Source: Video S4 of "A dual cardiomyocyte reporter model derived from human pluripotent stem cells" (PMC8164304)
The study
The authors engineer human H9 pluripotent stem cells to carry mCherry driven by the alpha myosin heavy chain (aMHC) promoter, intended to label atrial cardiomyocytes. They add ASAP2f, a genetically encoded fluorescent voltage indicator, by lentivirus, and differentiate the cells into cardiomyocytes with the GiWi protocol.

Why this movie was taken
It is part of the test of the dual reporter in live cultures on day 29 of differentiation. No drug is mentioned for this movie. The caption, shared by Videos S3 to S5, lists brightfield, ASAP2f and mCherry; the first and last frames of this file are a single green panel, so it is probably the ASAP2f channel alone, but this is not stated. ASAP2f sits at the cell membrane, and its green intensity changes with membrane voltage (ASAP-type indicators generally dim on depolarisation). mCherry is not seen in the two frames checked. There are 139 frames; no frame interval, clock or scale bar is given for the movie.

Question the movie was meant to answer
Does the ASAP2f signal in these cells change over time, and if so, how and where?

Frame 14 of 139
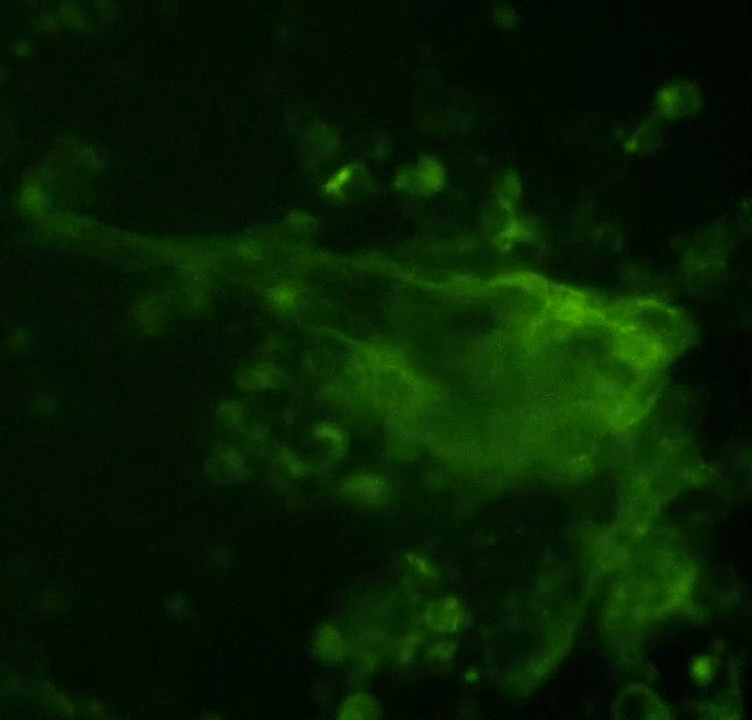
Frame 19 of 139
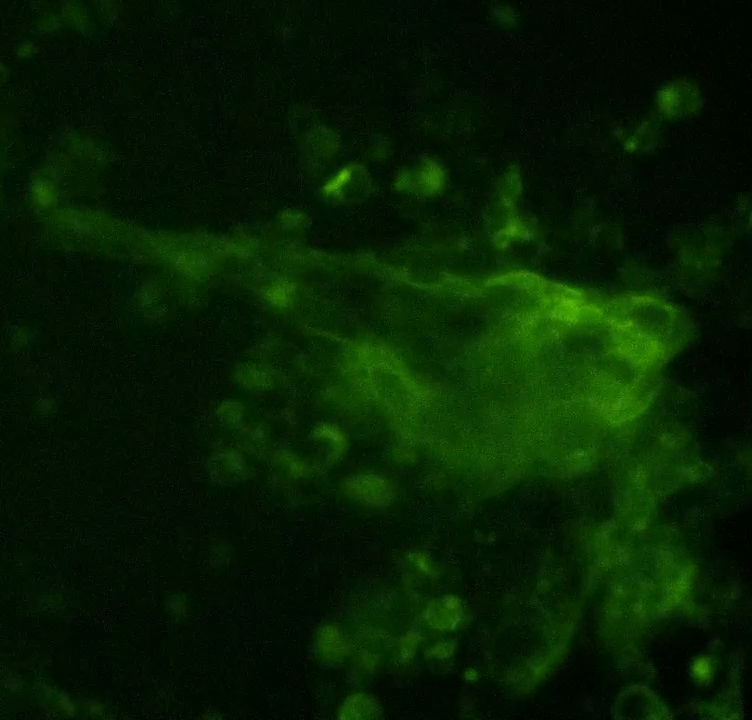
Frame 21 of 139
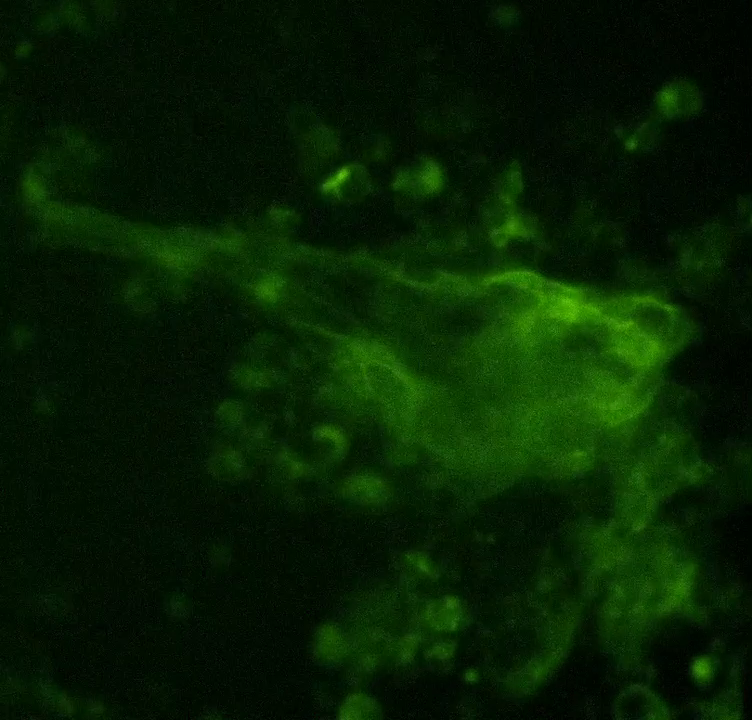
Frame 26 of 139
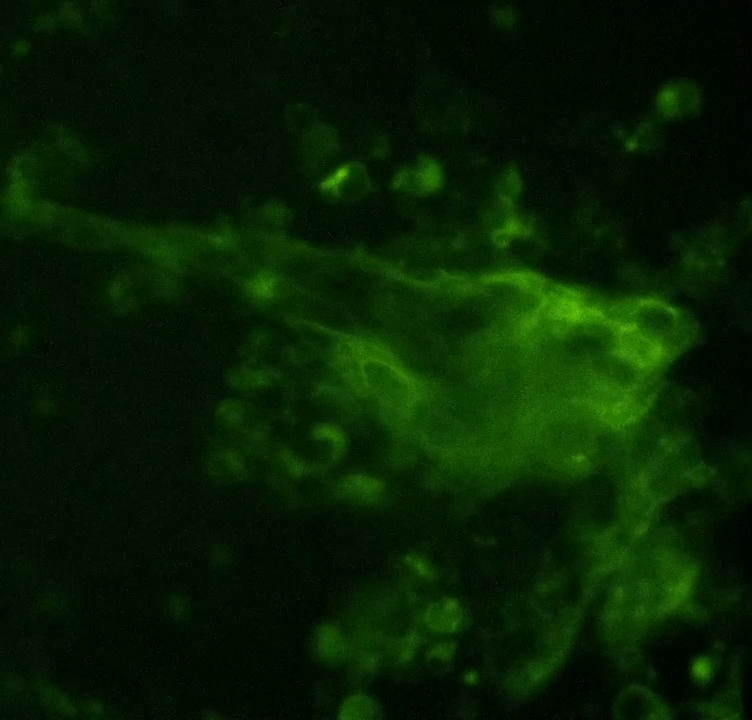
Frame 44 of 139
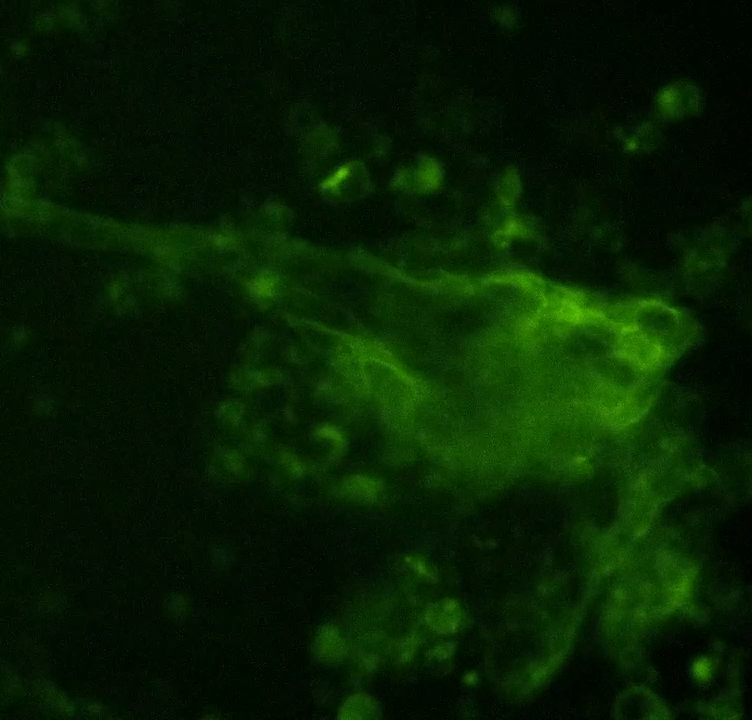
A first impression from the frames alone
The extension follows different paths in and out: it bows on the pull and is straight on the recoil, in all three beats. Seen: during the pull (frames 14-16, 66-71, 117-119) the hanging cell and mid-extension swing inward and downward, and the upper edge of the extension is concave. At a similar inward position on the way out (frames 19-20, 74-75, 121) the same cell sits clearly higher and the extension is straighter and thicker. The open loop repeats in each beat. The notes mention bowing and easing in beat 3 but do not treat it as a repeated loop. Inference: pull and recoil are not one deformation run backwards. Either parts of the tissue activate in sequence, with a downward-pulling part first, or the extension stiffens later. A slender strand squeezed passively between its ends would tend to buckle further as it shortens. This one straightens while short, which favours delayed active shortening in the extension over the passive compression left open in the notes. Viscous lag of the hanging cell is an alternative.

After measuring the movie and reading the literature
Heart-cell strand keeps shortening after main clump relaxes
In one beating clump of human stem-cell-derived heart cells, an attached strand bows as the clump pulls it in and reaches its shortest length only when the clump has nearly relaxed, so its middle follows an open loop in all five beats recorded; the cause is not tested.

What is untested comes first: no recording here measures force, calcium or sarcomeres in the strand, so its cause of motion is inferred, and everything comes from one strand in one field.

The loop is real. In 3 of 3 green beats the hanging cell enters low and leaves 11-14 px higher at the same inward position; its path opens 8.5-10.2 px, the strand base under 1 px. The paper's brightfield movie of the same field, the check the first reader asked for, repeats it in 2 of 2 beats, not only in the hanging cell but in a spot embedded in the strand and at the outer end. The upper edge bows to twice its resting sagitta on the pull, then returns to resting curvature; it is not truly straight. The stated refutation, loose material lagging below a strand without a loop, fails.

Segments shorten in order. The lower cord leads and the body peaks one frame later; this displaces the strand's middle downward. The strand is shortest last, -8.6 and -8.8% at frames 39 and 95, when the body is almost back. All four distances spanning the strand agree, and correcting for the bow changes nothing. In green, the strand is about 30% thicker on recoil.

Active shortening is the likeliest cause, about 70%. In 8 of 8 inward frames the strand is already shorter than at rest, whereas a towed passive strand should be longer. While it is still short, neck and body are carried outward past rest, and the green base overshoots 3.3-3.4 px in 3 of 3 beats.

Several measurements speak against a clean verdict. The cell pile on the outer end trails the pull, its distance to the strand spot growing by 8-9 px, and it moves no further than the neck, so drag there is real. The hanging cell's distance to the lower cord is shortest early. Green sagitta is noisy. Strand shortening starts with the first moving frame, so 'delayed' may simply be 'longer'. A non-linear passive strand (20%) is not excluded.

The paper plots fluorescence from two body regions only and does not discuss motion. The nearest paper opened reports relaxation in a different order and place from contraction in stem-cell cardiomyocyte sheets; dyssynchronous ventricles show the same early-late mechanics. What is new is a small, clear strand example. Movies S1 and S5 could not test it.

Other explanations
1. Passive viscoelastic strand with a dragging, anchored tip (20%). For: the tip pile does trail on the pull; a prestressed non-linear strand was not fully modelled. Against: strand shorter than rest in 8 of 8 inward frames; outward overshoot while short; a linear first-order follower fits badly, rms 3.8-4.3 px, though that excludes only the simple model.
2. Viscous lag of a loose hanging cell (5%). For: the hanging cell has the largest loop. Against: embedded strand spot and outer end loop too in 2 of 2 beats, and edge curvature differs in and out.
3. Out-of-plane tilt (4%). 8.6% foreshortening needs about 24 degrees. Against: steady sharpness and thickening. Not tested in 3D.
4. Drift, compression or focus artefact (<1%). Against: 5 of 5 beats in two recordings, with base and static cells not looping.

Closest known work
Nearest opened: PMC7511828 (passages), motion vectors in hiPSC-cardiomyocyte sheets. Same: contraction and relaxation differ in place and order; relaxation spreads from centre to periphery, and the authors suggest the centre may be passively stretched. New here: a free strand with segment lengths, bowing, thickening and overshoot in the same beat.
PMC10716988 (passages): early-activated ventricular wall shortens, then is stretched while the delayed wall contracts. Same mechanical logic; differs in scale, and the delay there is electrical and known.
Not opened, search openings only: PMC4512705 (asynchrony model), PMC9409501 (post-systolic shortening), PMC13574337 (sarcomere heterogeneity), PMC5387404 (heart marker trajectory).

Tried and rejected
Tracking windows that saturated at 40 px were enlarged. First brightfield tracking lost the outer end and was redone with closure within about 2 px. Two sagitta methods were discarded (feature jumping; junction cells in the window); the fixed-material fit is used. ASAP2f timing in the strand rejected: flux rises 9-21% above baseline on recoil from material motion. S4 tip positions near rest are unreliable (frame edge, r below 0.9), so no S4 percentage from rest is given. Edge-to-lowspot width narrows from 28.5 to 21 px on recoil, opposite in sign to the thickening; it spans the V between two cords, so I do not use it as strand thickness. S1 gave no usable strand.

